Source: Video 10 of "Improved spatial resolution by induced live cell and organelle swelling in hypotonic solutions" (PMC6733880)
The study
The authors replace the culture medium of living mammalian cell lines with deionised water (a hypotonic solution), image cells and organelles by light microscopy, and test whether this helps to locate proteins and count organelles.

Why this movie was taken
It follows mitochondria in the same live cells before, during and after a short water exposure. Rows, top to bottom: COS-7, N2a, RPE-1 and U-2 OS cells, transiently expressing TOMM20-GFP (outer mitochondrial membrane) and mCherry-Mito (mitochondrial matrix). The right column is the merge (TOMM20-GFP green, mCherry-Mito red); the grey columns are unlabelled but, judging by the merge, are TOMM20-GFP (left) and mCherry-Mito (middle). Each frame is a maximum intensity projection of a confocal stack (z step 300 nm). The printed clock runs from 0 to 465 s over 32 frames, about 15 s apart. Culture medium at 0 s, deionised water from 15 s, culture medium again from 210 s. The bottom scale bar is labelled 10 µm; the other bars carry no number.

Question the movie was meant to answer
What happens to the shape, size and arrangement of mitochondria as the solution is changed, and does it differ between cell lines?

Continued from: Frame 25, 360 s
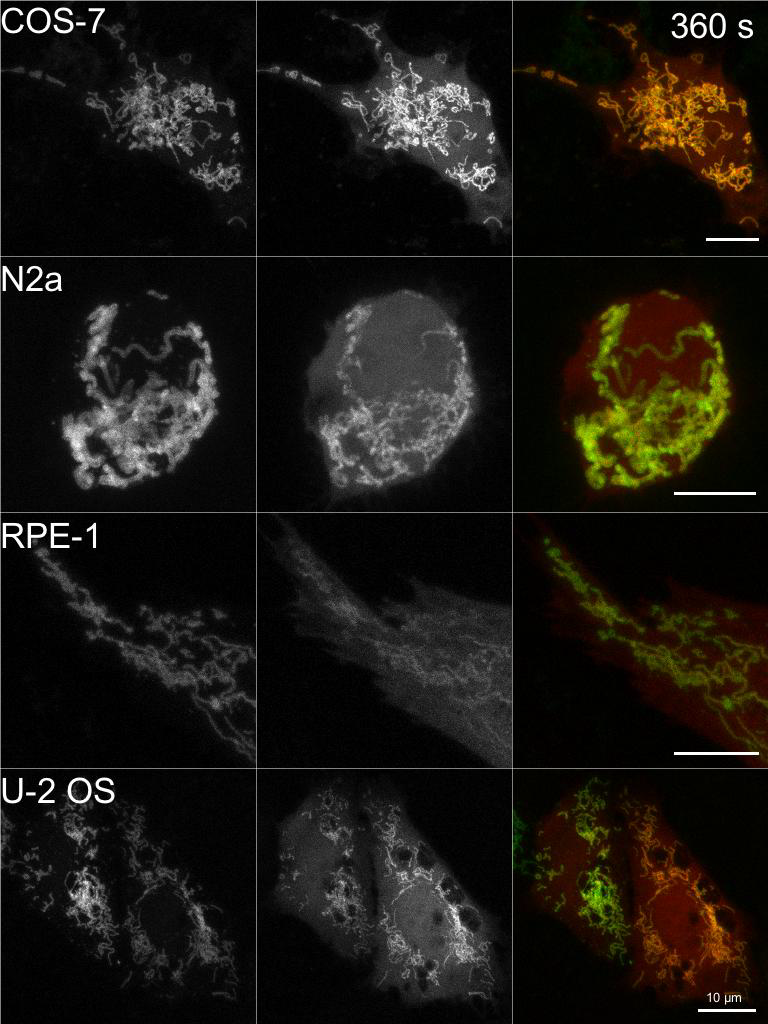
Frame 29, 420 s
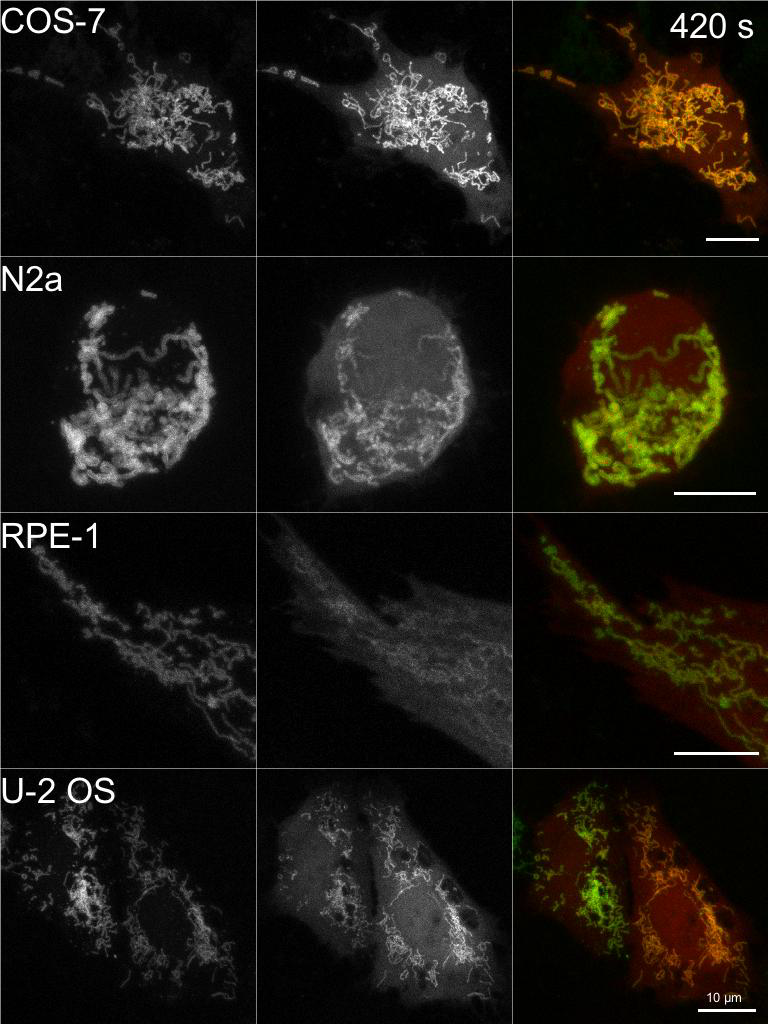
The system is close to a new steady state, with little net volume change, and what remains is mostly local rearrangement. COS-7 and RPE-1 keep their wavy tubules, and in COS-7 a peripheral hooked tubule only bends into a zigzag. Short mitochondria persist in its process; one was compact before the water, but its neighbours are shorter than at the start, so some shape changes may outlast the osmotic challenge.

N2a no longer slims clearly. Its long TOMM20 tubule still spans the mitochondria-poor region and now touches the far flank, but the chain there becomes more beaded by 390 s and leaves a compact cluster apart from the rest by 420 s, in both TOMM20 and mCherry-Mito. Fission, a retracting thin link or drift could explain this; it weakens my suggestion that the chain had fused, favouring close approach.

Several U-2 OS voids in the right-hand cell have faded, with diffuse mCherry-Mito reoccupying the space, and the dim region at the N2a edge is also shrinking. This supports reversible, vacuole-like dilations that probably drain or are resorbed, although a few remain.

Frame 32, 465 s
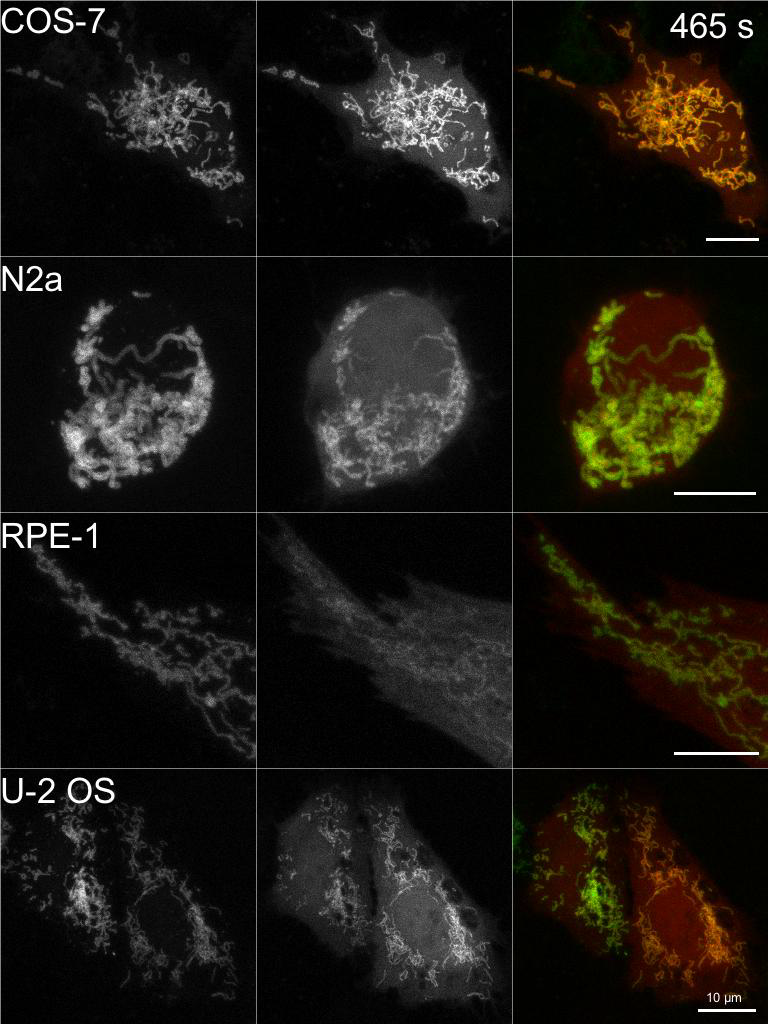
The mitochondria have recovered tubular form and now mainly bend and shift, with no clear overall volume change in any line. In N2a, a curled tubule on one flank straightens into a tapered one reaching into the mitochondria-poor region by 450 s, with only faint mCherry-Mito. Motor pulling, relaxing curvature or a shift in the imaged volume could explain this within its one 30 s update. The long tubule stays, while on the opposite flank the chain of beads opens a wider gap in both TOMM20 and mCherry-Mito, again favouring separable neighbours over a fused chain.

RPE-1 tubules and the compact mitochondria in the COS-7 process barely change, and the peripheral COS-7 zigzag keeps flexing into a shallow curve. A few U-2 OS voids remain, so their resolution lags behind mitochondrial recovery. Diffuse mCherry-Mito is back near its starting level in the right-hand U-2 OS nucleus but about 40% above it in RPE-1; that cell may have lost solutes in water and ended smaller than it began, or some matrix reporter may have leaked.

Across the movie, all four lines share reversible swelling, probably driven by water movement, but differ in size, timing and completeness; N2a swells most and deflates last. With one or two cells per line, these may be differences between individual cells.

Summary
Mitochondria enclose a solute-rich matrix within a folded inner membrane and a smoother outer membrane, so diluting the cytosol should draw water into the matrix. At 0 s, all four lines hold mainly tubular mitochondria. After water arrives at 15 s, mCherry-Mito gathers into separate ovals by 45 s, while TOMM20 often remains continuous. The outer membrane then rounds, giving chains and clusters of spheres by 105 s. Swelling slows by 165 s, when rims and matrix cores are still intact. Diffuse mCherry-Mito reports the cell's own swelling: it falls by about 40% in the right-hand U-2 OS nucleus and nearly half in N2a, then recovers fully or largely, so most of the fall was dilution and not bleaching. Medium returns at a listed 210 s, but nothing detectably reverses by 225 s; by 240 s COS-7, RPE-1 and U-2 OS mitochondria elongate, while N2a spheres only dent. N2a recovers tubules by about 360 s. From then to 465 s, mitochondria mostly bend and shift. The rapid return of tubules does not require mass fusion: single spheres can lengthen as they lose volume, as isolated RPE-1 rings do at 240 s, and matrix may respread through thin necks. Fission followed by fusion is not excluded.

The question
The movie clearly shows that water turns tubules into beads and then spheres, and that medium largely restores tubules (0, 45, 105, 165, 240 and 465 s). Mitochondria broadly keep their regional arrangement, but recovered tubules are often wavier, and shortened forms persist in the COS-7 process. It answers the line comparison only partly. All four respond; N2a forms the largest spheres (some above 2 µm, against about 1 µm for clear rings in the others, if all bars mark 10 µm) and deflates last, while the left-hand U-2 OS cell retains some threads. One or two cells per line cannot exclude cell-to-cell variation; another COS-7 cell, in Supplementary Video 3, still has many tubules after about 2 min in water. Whether beads are truly separate is unresolved. The N2a spheres missing at 225 s were probably not imaged.

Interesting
U-2 OS voids in diffuse mCherry-Mito appear at 240 s, peak near 285 to 300 s, then mostly shrink by 465 s; N2a shows a similar dim region. They are probably vacuole-like dilations (moderately sure). In other cells these form at the underside, inflated by expelled water trapped against the substrate more than by surplus membrane alone, and resorb within about 3 min (PMC4490354). A membrane dye, extracellular fluorescent dextran and a water-permeable gel substrate would test this.

RPE-1 mCherry-Mito loses contrast because the diffuse signal rises to about 40% above its start; the tubules' own signal above the cytosol ends near its starting value. Bleaching cannot produce that rise. The cell may have lost solutes in water and ended smaller than it began, or some matrix reporter may have leaked (low confidence). Cell volume measurement, a second matrix marker and a membrane-potential dye would help.

In N2a, TOMM20 threads with little detectable mCherry-Mito link spheres, and one sphere pair detaches by 135 s but meets the same thread again by 300 s. The outer membrane may outlast matrix continuity (fairly sure of the mismatch, unsure of scission). An inner-membrane label, matrix photobleaching and Drp1 inhibition or knockout would distinguish necks from fission.

